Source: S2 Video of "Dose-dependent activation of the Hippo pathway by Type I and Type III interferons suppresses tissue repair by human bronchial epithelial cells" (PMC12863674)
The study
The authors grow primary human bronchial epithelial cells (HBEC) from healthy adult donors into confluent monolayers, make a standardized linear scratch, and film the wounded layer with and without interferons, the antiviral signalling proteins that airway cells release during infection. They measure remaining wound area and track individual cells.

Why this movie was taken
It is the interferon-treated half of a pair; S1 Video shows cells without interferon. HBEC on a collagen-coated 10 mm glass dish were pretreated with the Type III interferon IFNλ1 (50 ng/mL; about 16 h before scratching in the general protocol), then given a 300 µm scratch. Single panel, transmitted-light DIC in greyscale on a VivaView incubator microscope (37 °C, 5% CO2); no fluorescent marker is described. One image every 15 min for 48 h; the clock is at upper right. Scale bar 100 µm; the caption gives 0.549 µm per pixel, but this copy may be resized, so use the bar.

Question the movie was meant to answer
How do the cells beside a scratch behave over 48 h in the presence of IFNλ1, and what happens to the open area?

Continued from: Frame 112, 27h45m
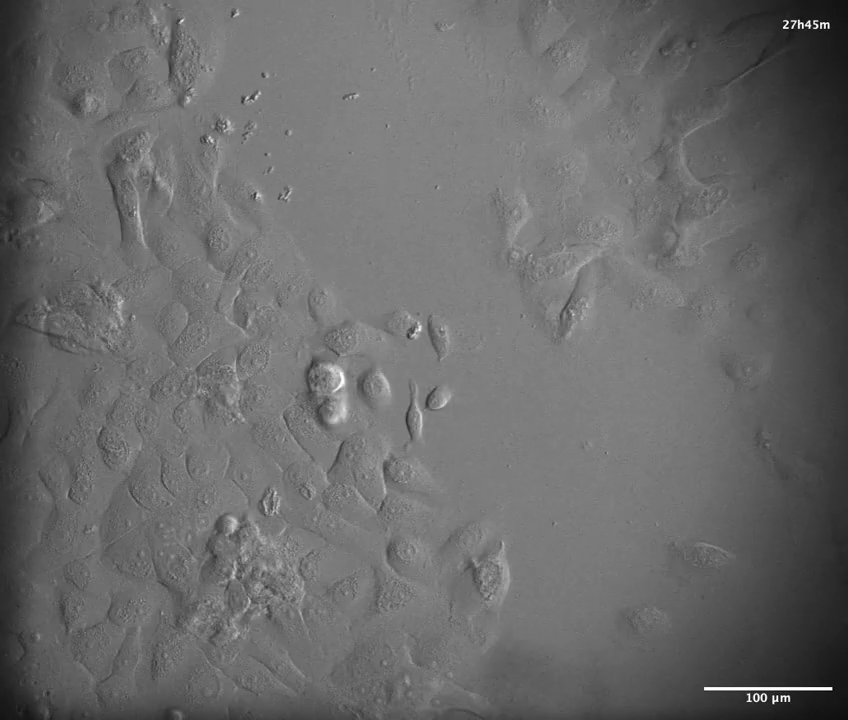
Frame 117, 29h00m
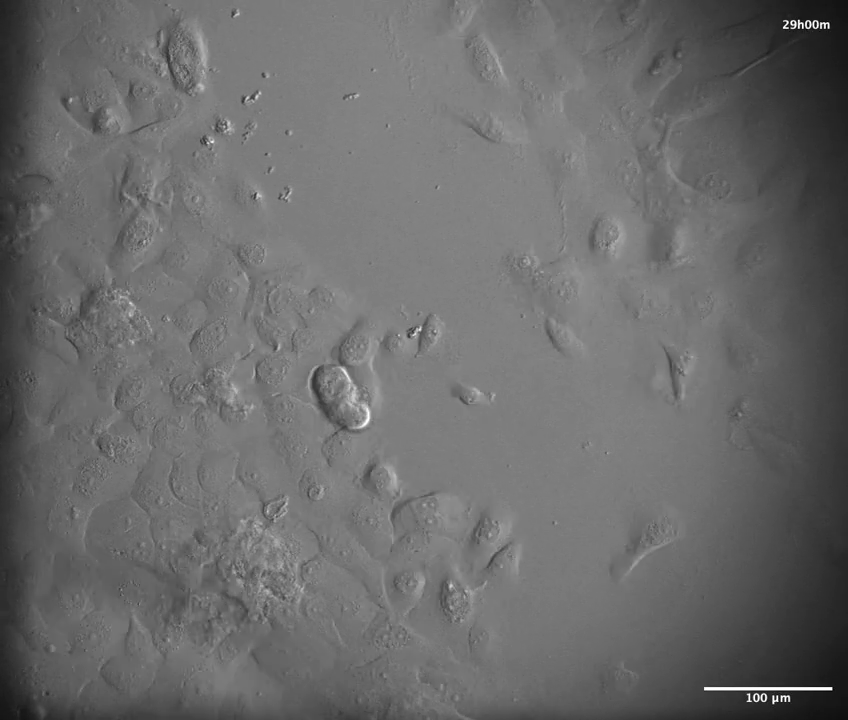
Cells are being exchanged across the wound faster than it is being covered. The daughters from the 27h15 division kept separating: one rounded, then crawled about 110 µm toward the far side and lay elongated beside its scattered cells by 28h45. The other moved down to the left edge, touched a cell there around 28h15, was free again by 28h30 and headed back up the gap. Contact again failed to hold it, although division had produced motile cells.

The far side has loosened after its advance. Its elongated front cell retreated by about 90 µm, although spindle cells higher up gained perhaps 40 µm. On the left, edge cells mostly slid down the margin by 70-80 µm, with little net advance. Weak coupling and changing polarity probably explain these offsets.

The refractile pair at the left edge has not flattened and looks lobed and granular. A brief process at 28h00 suggests some remaining activity, but dying or poorly attached cells are likelier than fresh daughters.

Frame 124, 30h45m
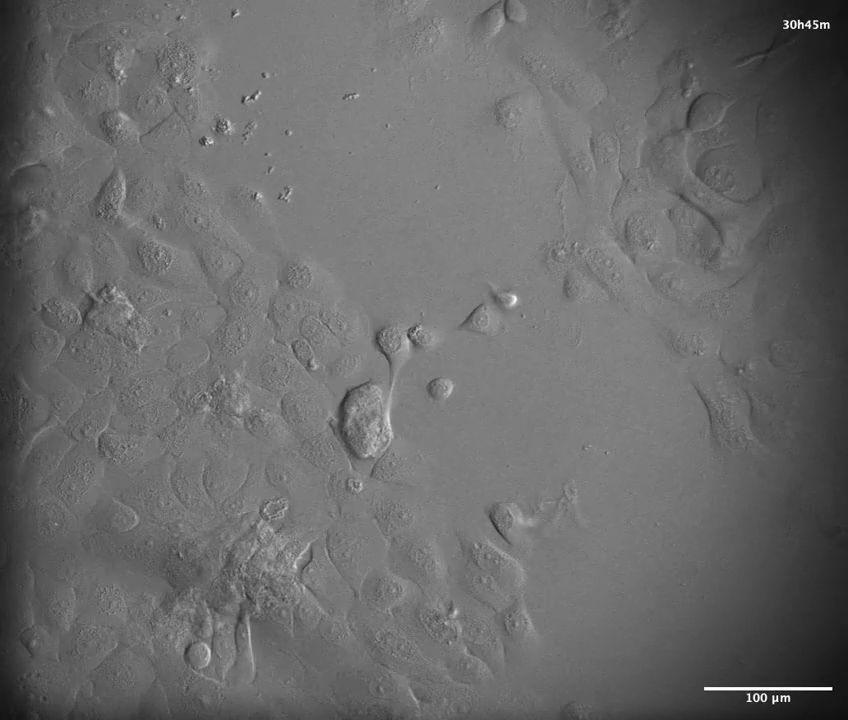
The IFNλ1-treated front is narrowing locally as loosely linked cells file out from the left edge. By 30h45 their leading cell touches a refractile body, leaving about 50-60 µm to the nearest far-side cells. A follower remains stretched back to the old refractile pair by a long, taut process, so contacts there bear tension. The pair has become one lobed, granular mass, strengthening the case for dying cells.

On the far side, the upper cells have spread and packed together. In contrast, the lowest outlier crawled roughly 110 µm back toward its margin, so the lower wound is again almost bare: local cohesion and poor direction coexist.

Proliferation continues: a round cell in the upper gap split between 30h15 and 30h30. Near the centre, two refractile bodies met rather than divided. A lone spindle rounded up at 29h45 while a second, faint body was already some 55 µm away; by 30h00 a body with a tail pointing back that way lay beside it, so the newcomer probably crawled or drifted in. The former spindle then turned back about 65 µm toward the left edge while still rounded, by weakly attached crawling or drift; recoil after contact is possible.

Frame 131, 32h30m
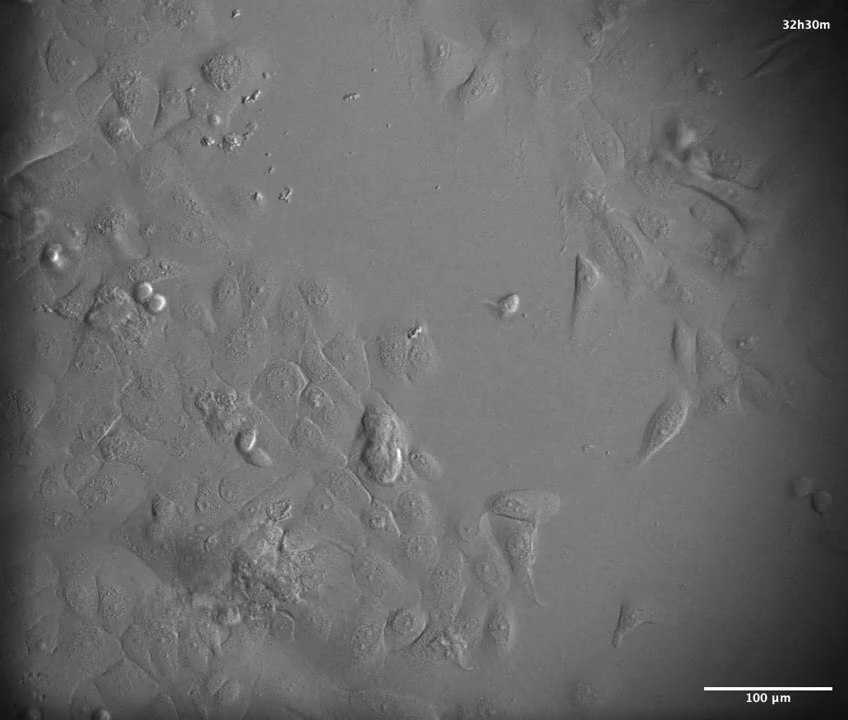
Proliferation has surged: five rounded cells in the left sheet split between 31h15 and 32h15, and far-margin cells produced two more pairs by 31h45 and 32h30. IFNλ1 is therefore not blocking cytokinesis here. Wounding can probably draw epithelial cells back into the cycle about a day later, which may explain the cluster, though chance is possible. Most daughters are still rounded inside the sheet, so they add cells before they add cover.

The file across the gap has come apart. Its leader slipped past the refractile body and crawled roughly 150 µm to the far-side cells, while the stretched process thickened, then let go of the lobed mass by 31h30. The followers stayed behind and spread, so the bridge was lost. Far-side spindles re-entered by perhaps 45-50 µm, and a lone cell came up from below.

The rounded body that was heading back at 30h45 reached the mass and flattened beside it, so it was probably a living, weakly attached cell.

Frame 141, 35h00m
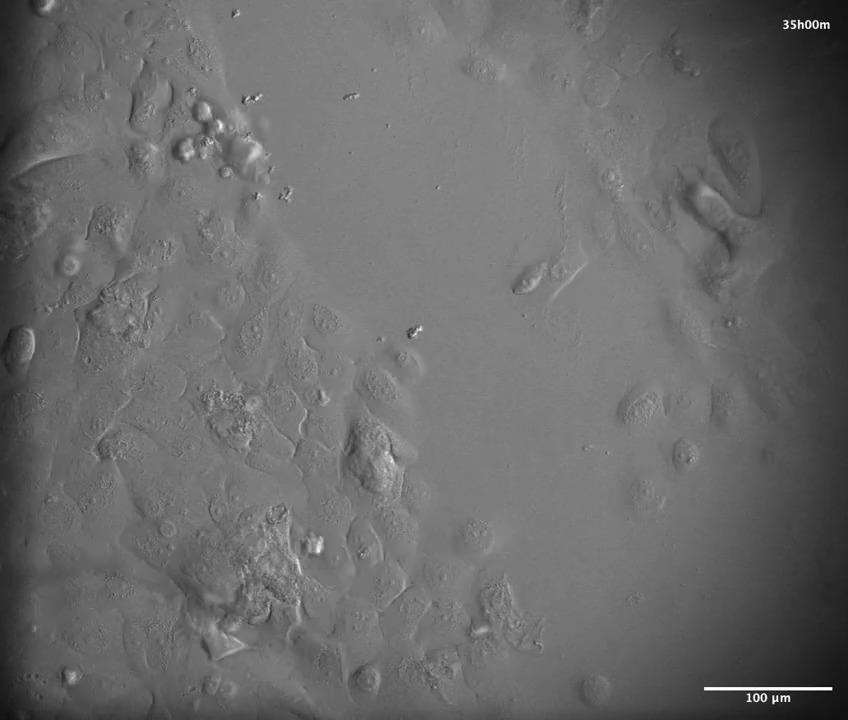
The burst of division is now turning into cover inside the left sheet: daughters of the 31-32h divisions flattened among their neighbours by about 34h15. The sheet's upper edge spread by perhaps 30-50 µm into a smoother diagonal, but its lower leaders pulled back by a similar distance and one now looks crumpled, so advance and retreat again nearly cancel.

The far side is regrouping. The lone cell from below crawled about 95 µm up the wound to join cells re-entering the bare lower half, while spindles there broadened. Near the centre, the lasting refractile body elongated after 33h45 and moved about 25 µm toward a spreading far-side cell, which reached it by 34h45. It is therefore probably alive and had only been weakly attached.

Division continues. At the upper left, two neighbouring cells rounded by 34h15 and four round bodies lay there by 34h45, so both probably divided almost together. Beside the flap, a cell was round at 34h00, pinched at 34h30 and two touching bodies at 34h45. Only one lobed body is clear at 35h, and its partner may be hidden by the flap, so division is likelier than apoptosis, though blebbing is not excluded.

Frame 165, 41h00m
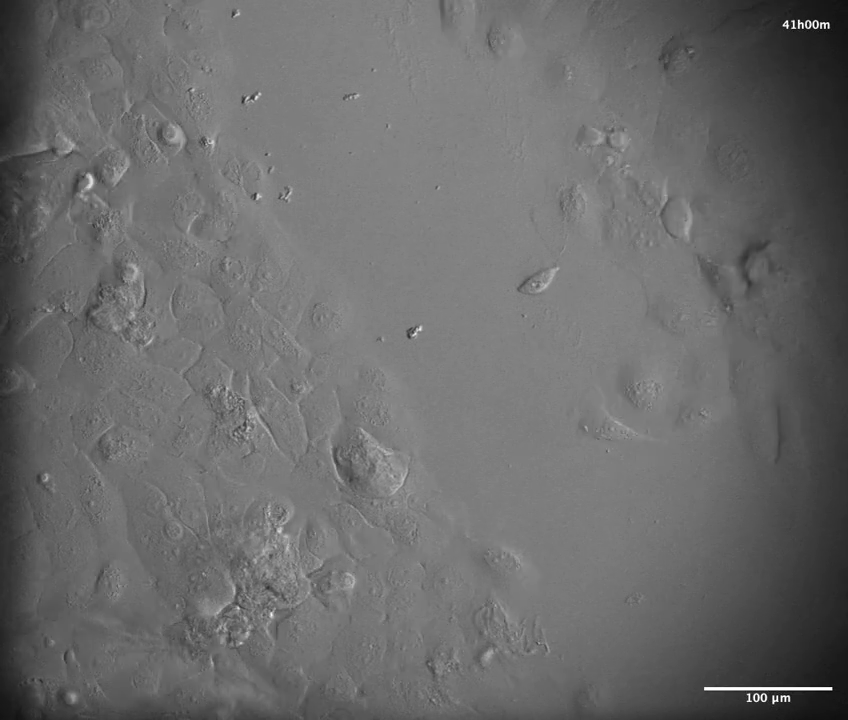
Six hours have gone mostly into turnover and packing, so the open area is almost unchanged, with about 140 µm still bare at the narrow mid-height. Left-sheet cells now show sharper, more angular shared borders, which suggests firmer contacts. They filled the bay above the lower leaders and made its edge a steadier diagonal. One lower leader moved about 25 µm while others made no gain; the crumpled one stayed in place, so it is probably no longer crawling.

Proliferation continues on both sides. Between the flap and the left edge, three cells rounded and split in turn, at about 36h45, 37h30 and 38h15. Daughters of the first flattened into the sheet by about 38h15, but one later pair stayed round until 40h before spreading, so adhesion returned slowly. On the far side, an upper front cell was round by 38h and a pair by 39h30, and its daughters were flattening at 41h.

The upper-left round bodies gave way to flat cells by about 36h45, with a bulb-tipped cell reaching out there at 36h, as expected of living daughters. The central body likewise rounded by 35h30 and was a spindle again by 38h15, consistent with weak, reversible adhesion.

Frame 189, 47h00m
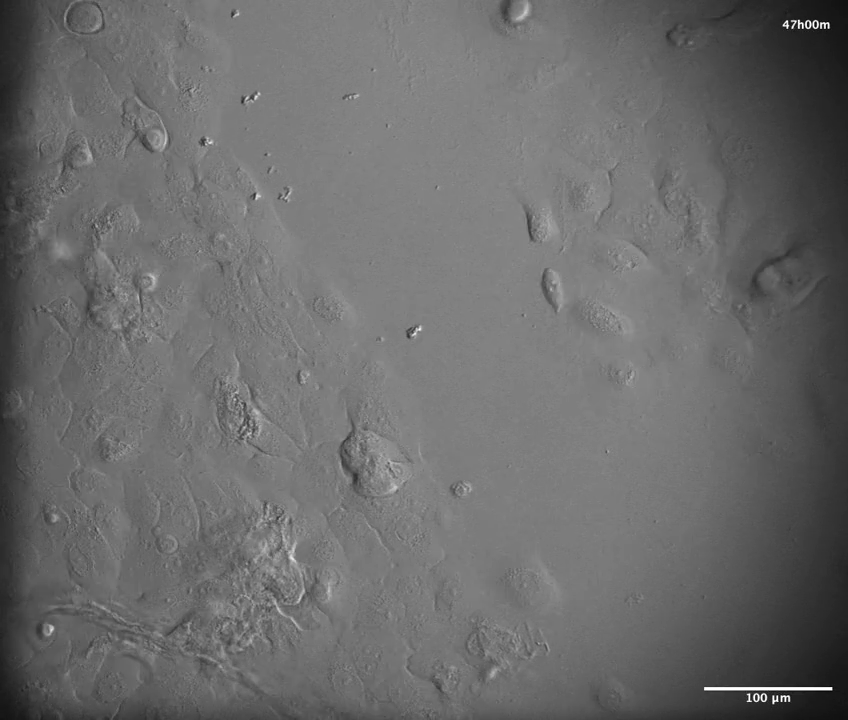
At almost 48 h these IFNλ1-treated cells still crawl and reshape, but the wound stays open, with roughly 150 µm bare between the nearest cells at mid-height. The far side has regrouped without closing it. The upper front pair flattened by about 42h, so that division probably became cover. Two cells from the lower half apparently moved up beside the long-lived spindle, leaving the region below bare. One passed just ahead of the spindle at about 46h15, touched it, and then crawled some 50 µm up the gap to lie beyond it by 47h: it moved along the wound instead of across.

The left edge barely advanced. Its cells lengthened along the margin, while one lower leader spread and moved about 25-30 µm. The crumpled leader stayed put, supporting inactivity.

A cell in the upper gap rounded by 42h45, became irregular and constricted at 43h30-43h45, then was a single sphere again from 44h, so a failed cytokinesis or vigorous blebbing is likelier than normal mitosis. A wrinkled band beside the flap, distinct by 44h, is probably loosened matrix or epithelium settling or under traction. The untreated companion wound was covered by about 14h, so persistent opening goes with IFNλ1 in this pair, though single fields cannot prove cause.

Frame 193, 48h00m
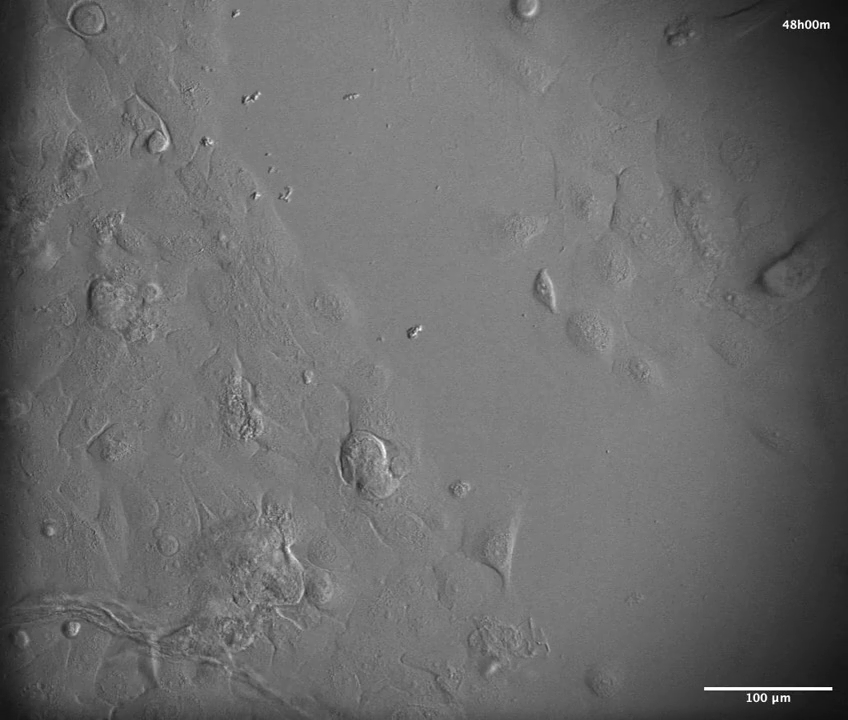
After 48 h with IFNλ1, these cells are still motile, but the wound remains open, with about 150 µm bare at mid-height. In this last hour, a lower leader outside the left sheet gave up its ground. It narrowed from a broad, flat cell into a tapered one with long processes, and crawled about 35 µm up the gap and back toward the sheet, so its polarity again did not persist.

On the far side, the upper front cell flattened and gained perhaps 10-15 µm, and a neighbour below edged in similarly, while another drew back and the long-lived spindle barely moved.

The lobed mass at the left edge rounded up behind a smooth, curved rim, perhaps swelling or one cell wrapping another. The wrinkled band beside the flap shifted and sharpened, consistent with loose material under traction. The upper-gap round cell is still a single sphere.

Across the film, crawling and cytokinesis persist, but cohesion and sustained direction probably limit closure. Since the untreated layer closed a similar wound within about 14h, IFNλ1 is a likely cause of the delay, although one field per condition, with different local cell density, cannot settle it.

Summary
Bronchial epithelial cells repair a scratch by spreading, crawling and dividing, but closure requires neighbours to move together. With IFNλ1, two ragged margins began about 400 µm apart (0h). By 6h, elongated leaders had halved the narrowest gap, but many moved singly, and about three-quarters of the open area remained.

From 12h the left margin became a more continuous sheet, while the far margin lost ground. Cells then often crawled along the wound, reversed or crossed without followers, and the open area hardly changed until about 22h. Both sides advanced around 24-28h, taking it to about half, and a loose file nearly bridged the gap at 30h45 but came apart by 32h30. Divisions were visible from about 8h and more frequent from 31h; daughters flattened mainly inside the sheets.

From 35h to 48h, cells packed and turned over with no net gain, leaving about 150 µm bare at mid-height and somewhat over half the area open. Motility and cytokinesis persisted; weak cohesion and poorly sustained direction probably limited repair.

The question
The movie answers what the cells do: IFNλ1-treated cells crawl and divide yet leave the wound open (compare 0h, 16h45, 32h30 and 48h). The left sheet advanced most and stayed more continuous, whereas far-side cells scattered, regrouped and repeatedly gave up ground.

The untreated companion film (S1) supplies the contrast. From a similar starting width its cells also enter singly at 6h, but followers fill in behind them; opposing cells mingle by about 10h, and the field is essentially covered by 13-14h and stays so. Slow, incomplete closure therefore goes with IFNλ1 in this pair. In mice, IFN-λ signalling interferes with lung epithelial repair, with reduced proliferation through p53 (PMC7292500). One field per condition, unequal local cell density, dim far-side illumination and a flap of loose material still limit the inference, and DIC does not report signalling.

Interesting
1. Contacts at the front often failed. Cells met and parted around 18h and 28h15, and the 30h45 file broke up. This could be contact inhibition of locomotion or weak cadherin adhesion. The separations are clear, but their cause is not; scattered leaders alone are not specific, as untreated cells show them too. Live E-cadherin and Rac reporters, with and without IFNλ1, would test it.

2. Division went on under IFNλ1 and rose late: seven cells split at 31h15-32h30, three more probably at about 34h45 and four between 36h45 and 39h30. Wounding may have drawn cells back into the cycle. I am confident of most divisions, but less so of synchrony, since one field allows chance. A FUCCI cell-cycle reporter in replicate wounds and unwounded layers would help.

3. Rounding was often reversible, and daughters often respread slowly. The lone left cell rounded at 23h30 and flattened by 26h00; near the centre a body rounded by 35h30 was a spindle by 38h15; one pair beside the flap stayed round until 40h. In contrast, an upper-gap cell constricted at 43h45 and returned to one sphere, perhaps a failed cytokinesis. Weak adhesion is moderately likely. Paxillin imaging with phospho-histone H3 and caspase-3/7 reporters would separate adhesion loss, mitosis and apoptosis.

